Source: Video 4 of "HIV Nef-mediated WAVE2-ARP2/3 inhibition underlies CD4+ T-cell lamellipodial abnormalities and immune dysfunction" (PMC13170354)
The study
The authors infect activated primary human CD4+ T cells from healthy donors with HIV, film them live, examine them by electron microscopy, and ask how infection affects cell shape, movement and the actin machinery.

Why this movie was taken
It is part of the basic description of cell shapes in HIV-infected cultures. It shows live primary human CD4+ T cells from an infected culture, apparently in transmitted light (brightfield), and the legend says it also includes transmission electron microscopy (TEM) of fixed cells. The file opens with a title card, and pictures fade in. Not every cell in such a culture need be infected, and no infection marker is stated for this movie; the virus isolate is not stated either. Original frames were taken 1 s apart and played at 25 frames per second, but the file contains many repeated frames, so file frames are not a reliable clock. Total duration and movie scale are not stated.

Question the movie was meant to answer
What shape do cells in an HIV-infected culture have, and how does their outline change over time and in different parts of the cell?

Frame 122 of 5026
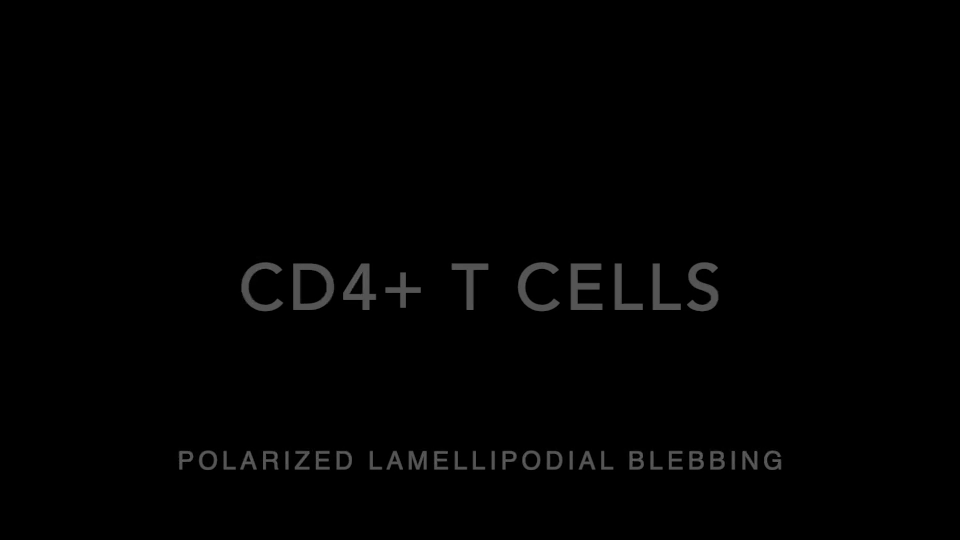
The system is the activated human CD4+ T cell, a small, soft cell whose outline is set by a thin actin cortex beneath the plasma membrane. In motile T cells generally, the cell polarizes: Arp2/3-driven branched actin, turned on through Rac and WAVE, pushes out a lamellipodium at the front, while myosin II contracts the cortex toward the rear and gathers a uropod. Blebs arise differently: where the membrane detaches from the cortex or the cortex ruptures, cytoplasmic pressure inflates a rounded bulge within seconds, and a new actin cortex then reassembles under it and pulls it back. Frames taken 1 s apart can follow both processes.

HIV could disturb this balance, since in other work Nef alters actin remodelling through PAK2 and cofilin, and Env, Gag and budding also engage the cortex. The movie asks where on the cell the outline changes, and how fast, in a culture where any given cell may or may not be infected.

No cell is visible yet; a fading title card names CD4+ T cells and "polarized lamellipodial blebbing". That is the authors' label, implying protrusion confined to one side. Whether the bulges are true pressure-driven blebs or actin-filled ruffles remains to be judged from the cells.

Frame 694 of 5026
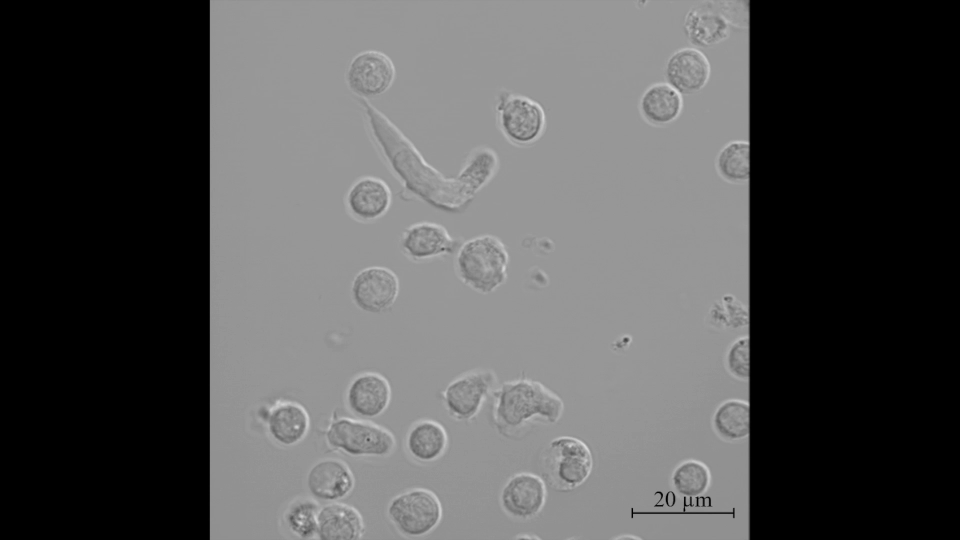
The culture now separates into resting and polarized cells. Most T cells stay round and smooth, about 9 µm across by the scale bar, as expected where cortical tension is even all around. A minority have broken symmetry: one low in the field extends a broad, irregular lobe, with fine spikes along another edge, possibly retraction fibres.

The most dynamic is a very long cell, apparently the same one throughout. It keeps a blunt, granular end, at times a small knob, while the opposite side is rebuilt. A long pointed process is drawn back into a thick, folded body (about frames 406–514); a thread-like process then appears and broadens until the bent cell spans roughly 40 µm. The process is therefore probably a drawn-out leading lamella and the granular end a uropod. In the authors' companion recording of the "rhino" shape, mitochondrial label likewise lies opposite the pointed process.

The caption calls this a transition between blebbing and "rhino", the authors' term. At this scale the compact stage cannot separate blebs from ruffles. The shared stretching of neighbours around frame 599 is probably a capture artefact, not shape change.

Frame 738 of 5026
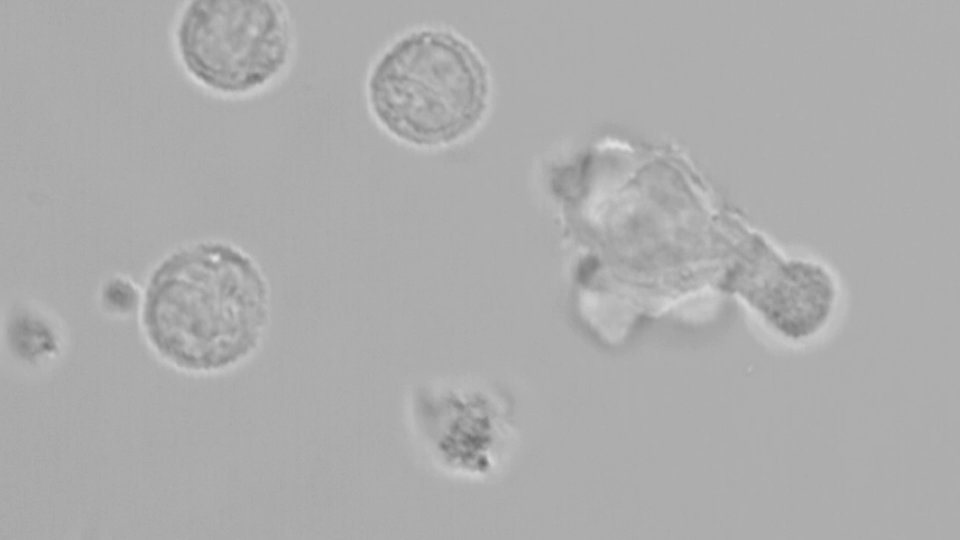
This T cell is strongly polarized and answers the question left open earlier: its body inflates what look like true, pressure-driven blebs, while the opposite pole keeps a compact, granular knob on a short neck. Smooth, clear domes bulge from the body, become angular veils, then largely withdraw. Two large rounded blebs swell next, one nearly as wide as a neighbouring round cell, and by now they have given way to folded, pointed sheets. Their smooth curvature and lack of granules fit membrane lifting off the cortex and filling with cytosol. The crumpling probably reflects actin rebuilding and myosin contracting beneath, possibly with Arp2/3-driven ruffling.

The knob resembles a uropod, which in T cells gathers organelles and contractile cortex. It swings but never blebs here, and relative to its neighbours the cell gains little ground, perhaps for lack of grip. Such one-sidedness argues against apoptotic blebbing. Infection of this cell remains unshown.

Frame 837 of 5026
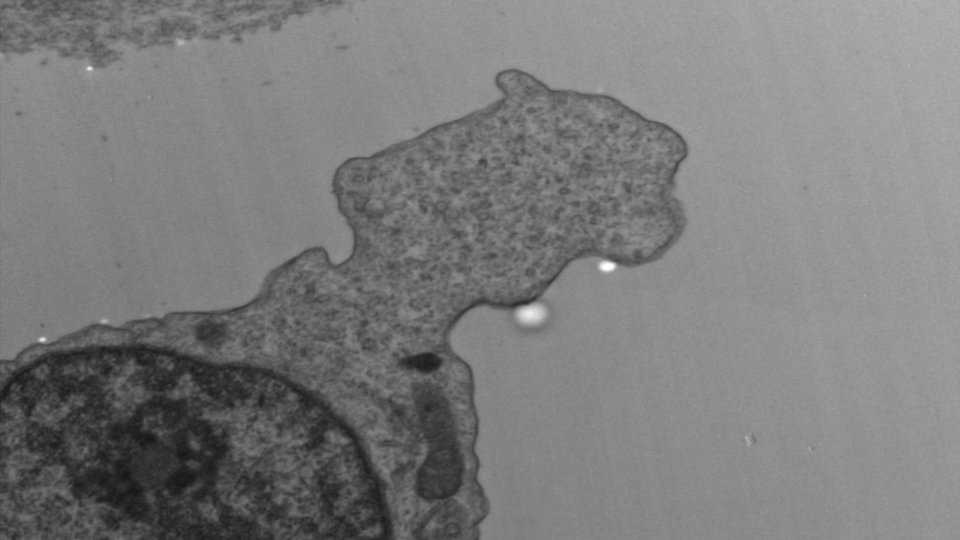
The polarized T cell keeps renewing blebs on the pole opposite its uropod-like knob, and a fixed cell now suggests what fills such bulges. Clear domes appear at changing sites on the body and are replaced by folded sheets and a blunt lobe, while the knob stays compact and unblebbed. The cell now gains ground: measured against nearby round cells, its body and knob shift by roughly 0.6 to 0.8 of a round cell's diameter, blebbing side first and knob trailing, though these loose cells also drift.

The movie then cuts to TEM of a different cell. Its broad lobe is packed with fine granules, probably mostly ribosomes, whereas the mitochondrion and dense bodies stay near the base beside the nucleus. Branched actin usually excludes ribosomes, so this favours cytosol pushed in by pressure, although TEM preserves actin poorly. The nucleus retains a nucleolus and shows no collapsed chromatin, which argues against apoptosis. No virions are evident, so infection remains unshown.

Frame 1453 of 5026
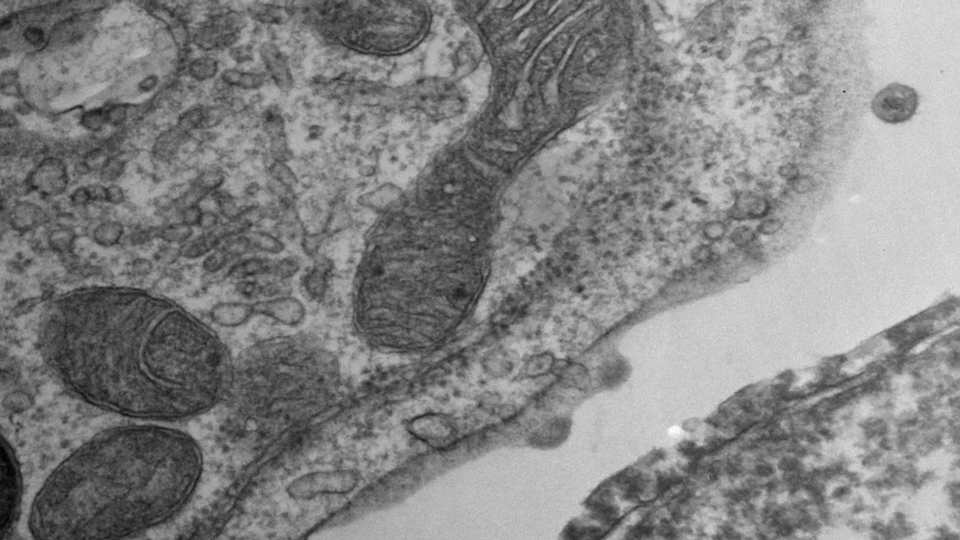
The fixed T cell proves to be polarized from end to end: one pole is the nearly organelle-free lobe and the other is packed with organelles. The view first travels without a cut from the lobe, along the intact nucleus, to the far pole (frames 838–946), so both belong to one cell and the nucleus lies between them. Beyond the nucleus crowd mitochondria with intact cristae, dense bodies that are probably lysosomes, pale droplets and small stacked cisternae resembling Golgi, with no large bleb on this margin. This is the same order as in the live cell, from bulging side to granular, unblebbed knob, and supports calling that knob uropod-like.

The plasma membrane of this organelle-rich pole carries two small, dense bumps, and a free particle with a dense centre lies just outside. Judged against the mitochondria, their size fits HIV, so Gag is probably assembling and budding here, although captured virus or obliquely cut membrane could look similar. This fixed cell is therefore probably infected; the live cell's status remains unknown. In other work, Gag concentrates at the uropod of polarized T cells [PMC2965768]. The neighbour's clumped, pale cytoplasm suggests a dying cell. Panning over fixed material shows no sequence in time.

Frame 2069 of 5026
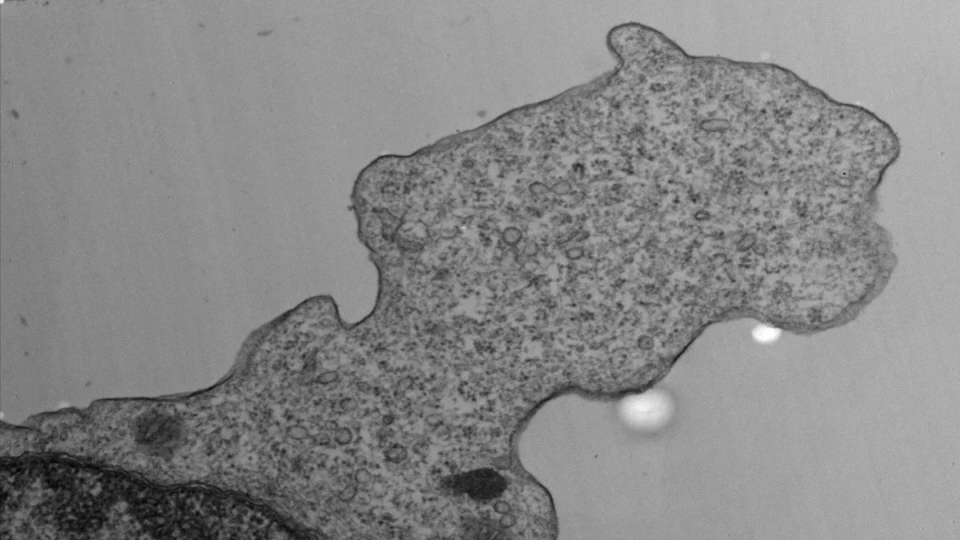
The fixed T cell organizes its organelle-rich pole around a centrosome, which strengthens the uropod reading. A centriole ringed by dense pericentriolar material lies beside Golgi stacks just beyond the nucleus, surrounded by mitochondria, lipid-like droplets and dense, probably lysosomal bodies. In migrating T cells generally, the centrosome and Golgi trail behind the nucleus, so this pole is probably the rear. Its margin carries only low ridges, and the same virus-sized particle lies just outside.

The view then cuts to the blebbed lobe at the other end of this same cell. There, ribosome-like granules and a few small vesicles reach almost to the membrane, while larger dense bodies stay near the nucleus. Several rounded shoulders and a small knob, separated by inward notches, suggest successive bulges arising from one another, with the cortex holding between them. No broad ribosome-free actin zone is evident, again favouring pressure over a lamellipodium. One cell thus keeps its centrosome and organelles at one pole while a cytosol-filled lobe forms at the other, though stills cannot show growth or retraction.

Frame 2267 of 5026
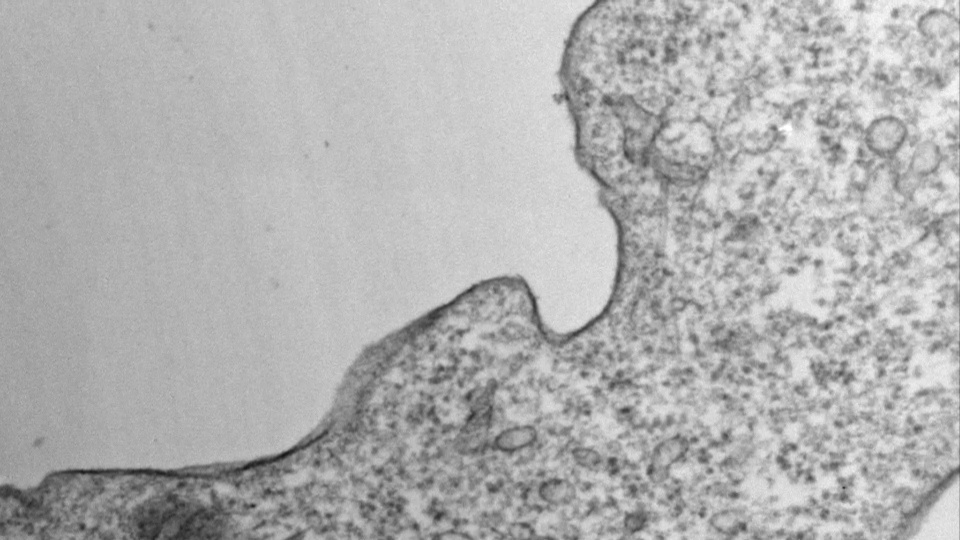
The T cell's lobe is continuous with the cytoplasm around the nucleus, so bulk cytosol can flow into it. In this closer pass over the same fixed cell, clustered granules, probably polyribosomes, run from the nuclear envelope into the shoulders without a barrier. A mitochondrion with intact cristae and a dense, probably lysosomal body remain near the base. The double nuclear envelope is intact, again arguing against apoptosis.

The lobe is not free of membranes, which refines my earlier "nearly organelle-free" description: it holds scattered smooth vesicles and, near one shoulder, a larger vacuole with internal material, possibly endosomal. Beneath the notch there are faint fibrils but no thick actin band, so my idea that cortex holds the notch is only weakly supported. The grey margin on the lower shoulder is probably obliquely cut membrane, not thickened cortex. Filaments curving alongside the nucleus may be intermediate filaments, which could help keep it back. No budding virus is clear here.

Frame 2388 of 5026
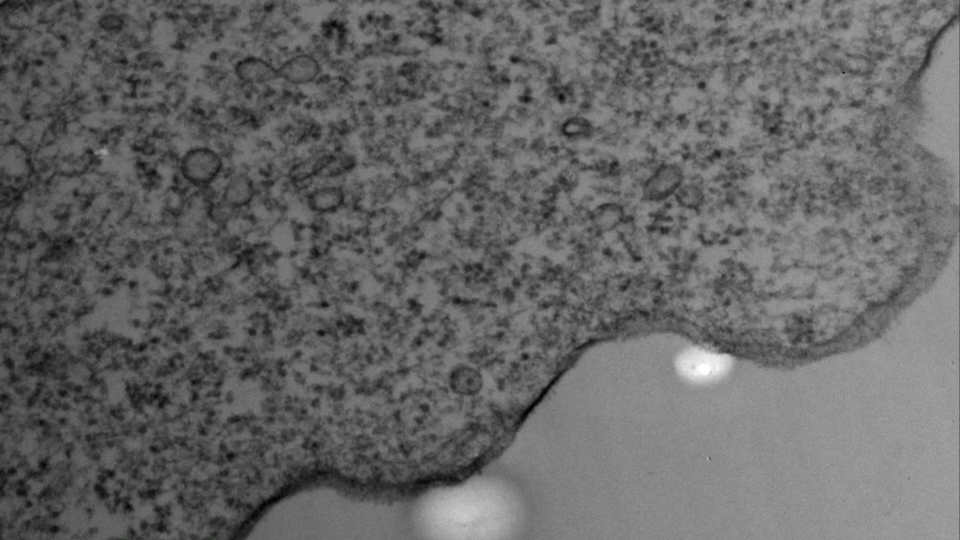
The T cell's far lobe looks like confluent cytosol-filled bulges, with possible cortical filaments at its tip. This is still the fixed cell: the same pair of vesicles appears in both views, so only the viewpoint has moved toward the lobe's end, and nothing grew or retracted. Clustered granules, probably polyribosomes, reach close to the membrane along the upper flank, again favouring pressure-driven filling. A short, rounded knob stands on that flank, its finely granular interior open to the lobe, as a small secondary bleb would be.

The end bulge differs. Its cytoplasm is paler, poorer in ribosomes and streaked with fine filaments, and a grey fibrillar rim follows its margin and the neighbouring concavity. This could be cortical actin reassembling under an older bleb, or early branched actin, so it qualifies my earlier finding of no actin-rich zone; oblique cutting of the membrane could also produce the rim. Small vesicles, one dumbbell-shaped, lie deeper, but no mitochondria or clear budding virus are visible here.

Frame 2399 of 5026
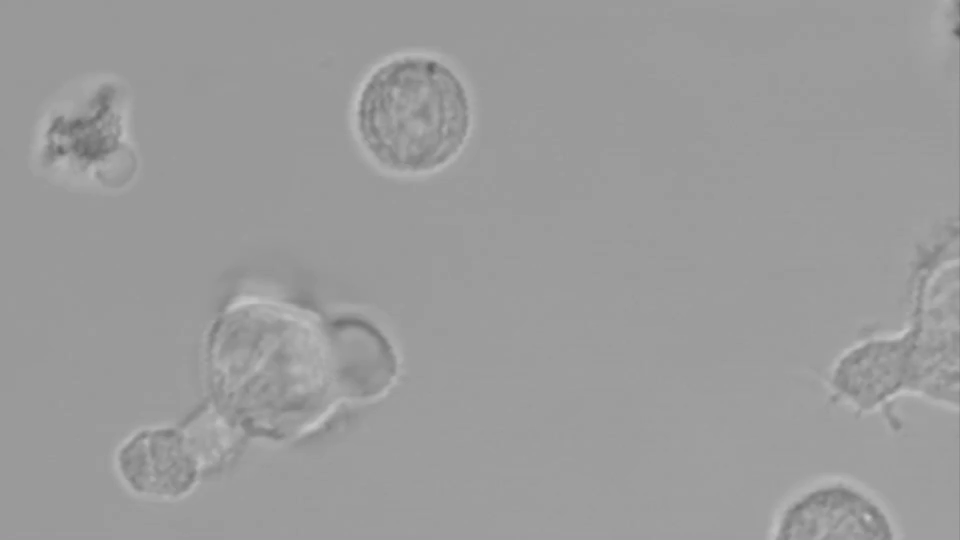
The living T cells again combine a clear bulge and a granular knob, the same order that TEM traced along one fixed cell. The movie has cut back to live cells, so this is not growth of the fixed lobe. One T cell carries a smooth, granule-free dome, roughly two-thirds as wide as the round neighbour, opposite a granular knob on a pale neck. The dome fits cytosol inflating detached membrane. The knob is probably a uropod, though a small attached cell could look similar. Out-of-focus veils around the body may be folded membrane from other bulges.

A second polarized cell bears thin spikes and a thicker, bent process on and beside its knob, probably retraction fibres or microvilli, so this pole is not uniformly smooth. The shrunken, dark cell with one clear bubble is probably dying, a useful contrast with the blebbing cell's large, intact body. Blebbing dynamics and infection status cannot be judged here.

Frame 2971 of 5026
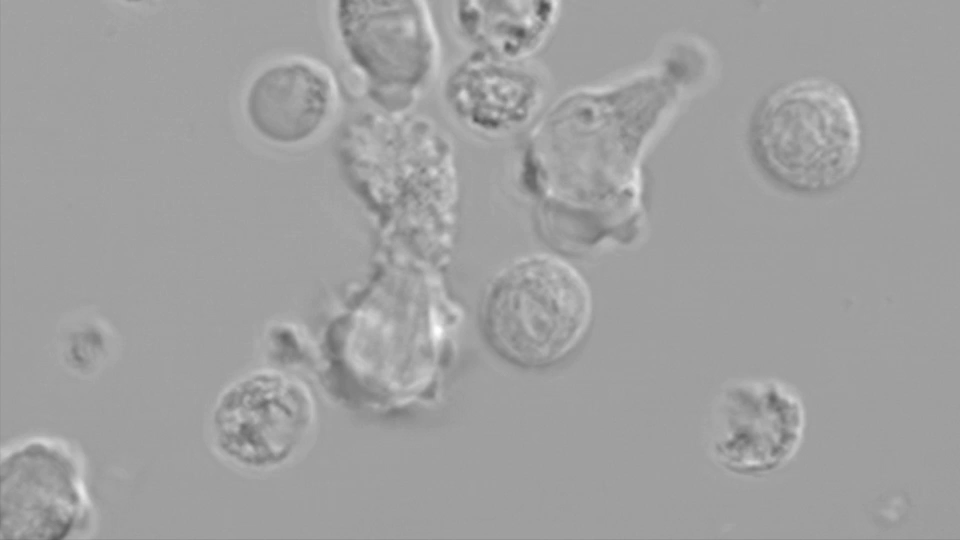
Two live T cells in turn keep a stable front–back axis while their fronts are repeatedly rebuilt. The dome-bearing cell first replaces its dome with others at shifting sites, loses them, then raises two new ones, while its granular knob stays in place. The movie then cuts to another cell. One pole stays coarsely granular and bumpy beyond a neck, lengthening and shortening without large blebs. The opposite side first extends a chain of clear bulges ending in a fringed lobe, echoing the confluent shoulders in TEM. That lobe then gives way to ruffled folds, a broad clear cap and a round bleb, and only low bumps remain now. This suggests repeated cycles of pressure-driven inflation, actin rebuilding and myosin-driven retraction, with the folds possibly Arp2/3-dependent.

Neighbours repeatedly pass back toward the granular pole, some by over a cell diameter, so the cell probably migrates bleb-side first, although flow past an anchored cell could contribute. The granular pole is about as wide as a round cell, so "compact knob" does not describe every uropod-like rear; a syncytium or attached second cell is possible. A nearby cell pairs a long tail with a clear front lobe, so this polarity is not unique. Infection remains unshown.

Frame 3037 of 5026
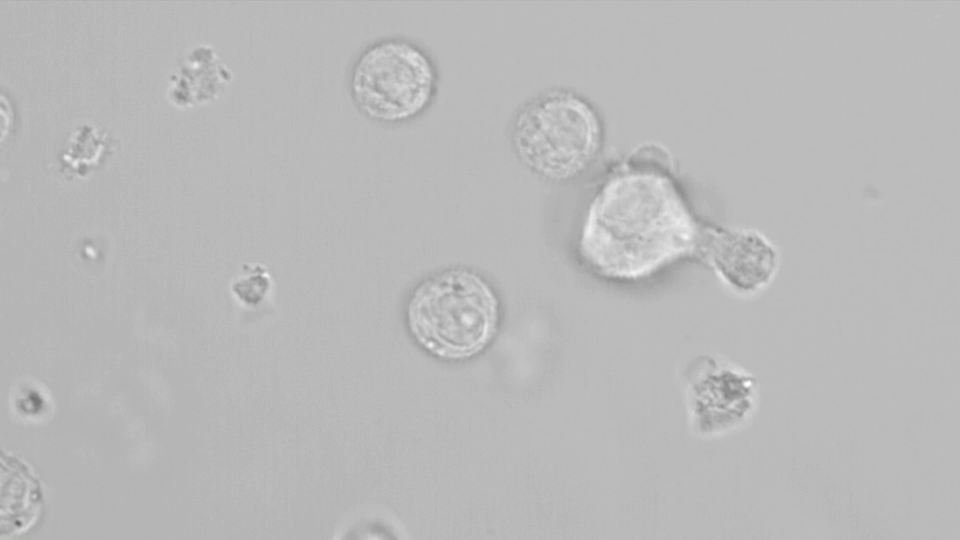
In this new live field, a T cell holds its polarity while the bleb-bearing side switches form. Its granular knob stays on a neck and never blebs. The opposite side first carries folded veils and a round dome, then spreads into a broad clear skirt with fine spikes. A large lateral dome follows, then a rosette of clear blebs, then a single round bleb; now only a small bleb remains, off to one flank. The spiked skirt looks more actin-driven, probably a lamellipodium, so pressure and actin polymerization seem to alternate in one region. Beneath the rosette, the granular interior keeps a smooth edge, perhaps the old cortex left behind by detached membrane, or the nucleus. A focus shift may hide some late bulges.

Relative to several neighbours, the cell advances by roughly half to one round-cell diameter, knob trailing, supporting bleb-side-first migration. The adjacent round cell also shifts away, possibly pushed. Infection remains unshown.

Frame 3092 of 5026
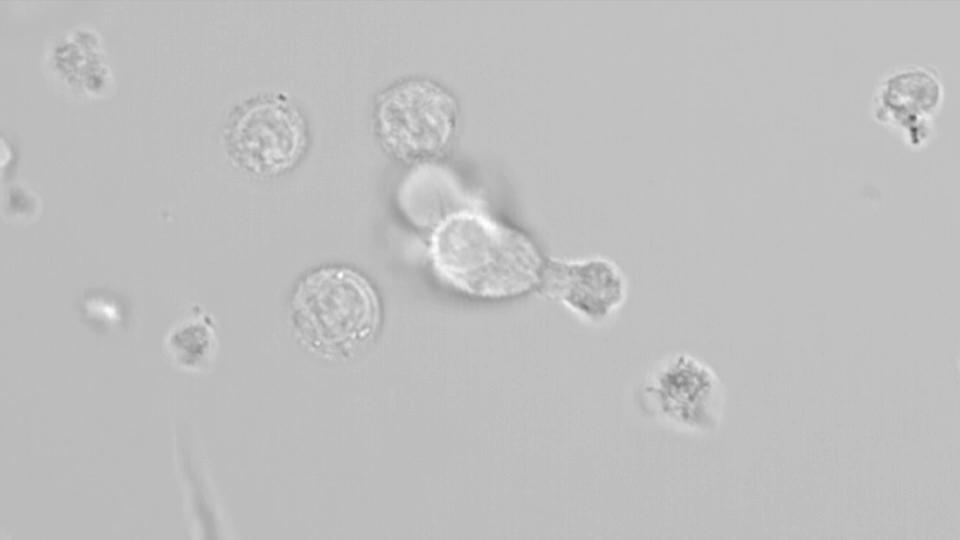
The T cell keeps renewing blebs across its front while its rear remains one unblebbed, uropod-like knob, and the bleb sites are now shown to be local and independent. The small flank bleb has gone, and a clear, fringed cap spreads opposite the knob, then withdraws. Two smooth domes next emerge at separate sites, with the granular body's edge intact between and beneath them, as expected if membrane detaches at weak cortical patches. The smaller dome crumples into a spiky remnant while the larger persists, fitting actin and myosin rebuilding beneath one bleb at a time. Another fringed cap follows, then a large dome outside the focal plane, so blebs also form above or below it.

The body now tapers toward the neck, probably through contraction or rotation; the knob first lengthened, then compacted. Most neighbours drifted the same way, leaving a relative advance of under half a round-cell diameter against them, so drift explains much of this movement and the migration evidence is weaker here.

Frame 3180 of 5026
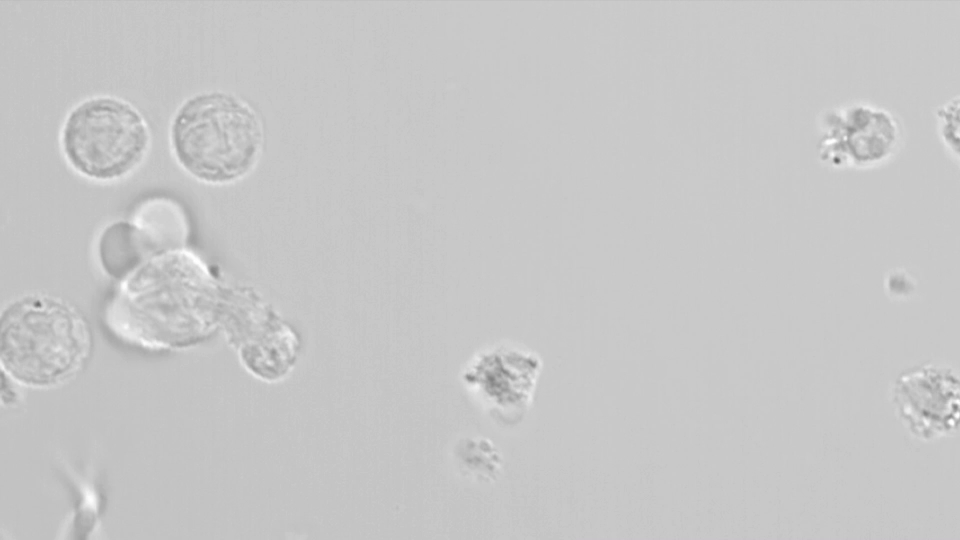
The T cell keeps its axis while both ends remodel, the front quickly and the rear slowly. Two smooth domes overlap at the front, then a single dome gives way to an angular clear cap as a cluster of blebs appears on another flank. Those blebs withdraw in turn, and a clear lobe precedes two new domes. Pressure-driven detachment therefore shifts around the front, with cortex probably rebuilding behind it.

The narrow neck meanwhile thickens into a broad, granular column that persists, so cytoplasm and probably organelles now occupy it. Earlier notes treated the rear as a fixed knob on a stalk; it is better seen as a deformable, unblebbed rear. Relaxed contraction at the neck or cytoplasm squeezed backward could explain this; rotation may add to it.

The cell outpaces most neighbours by one to two round-cell diameters, bleb side first, strengthening the case for migration. However, the round cell ahead nearly keeps pace, so uneven flow remains possible. Infection remains unshown.

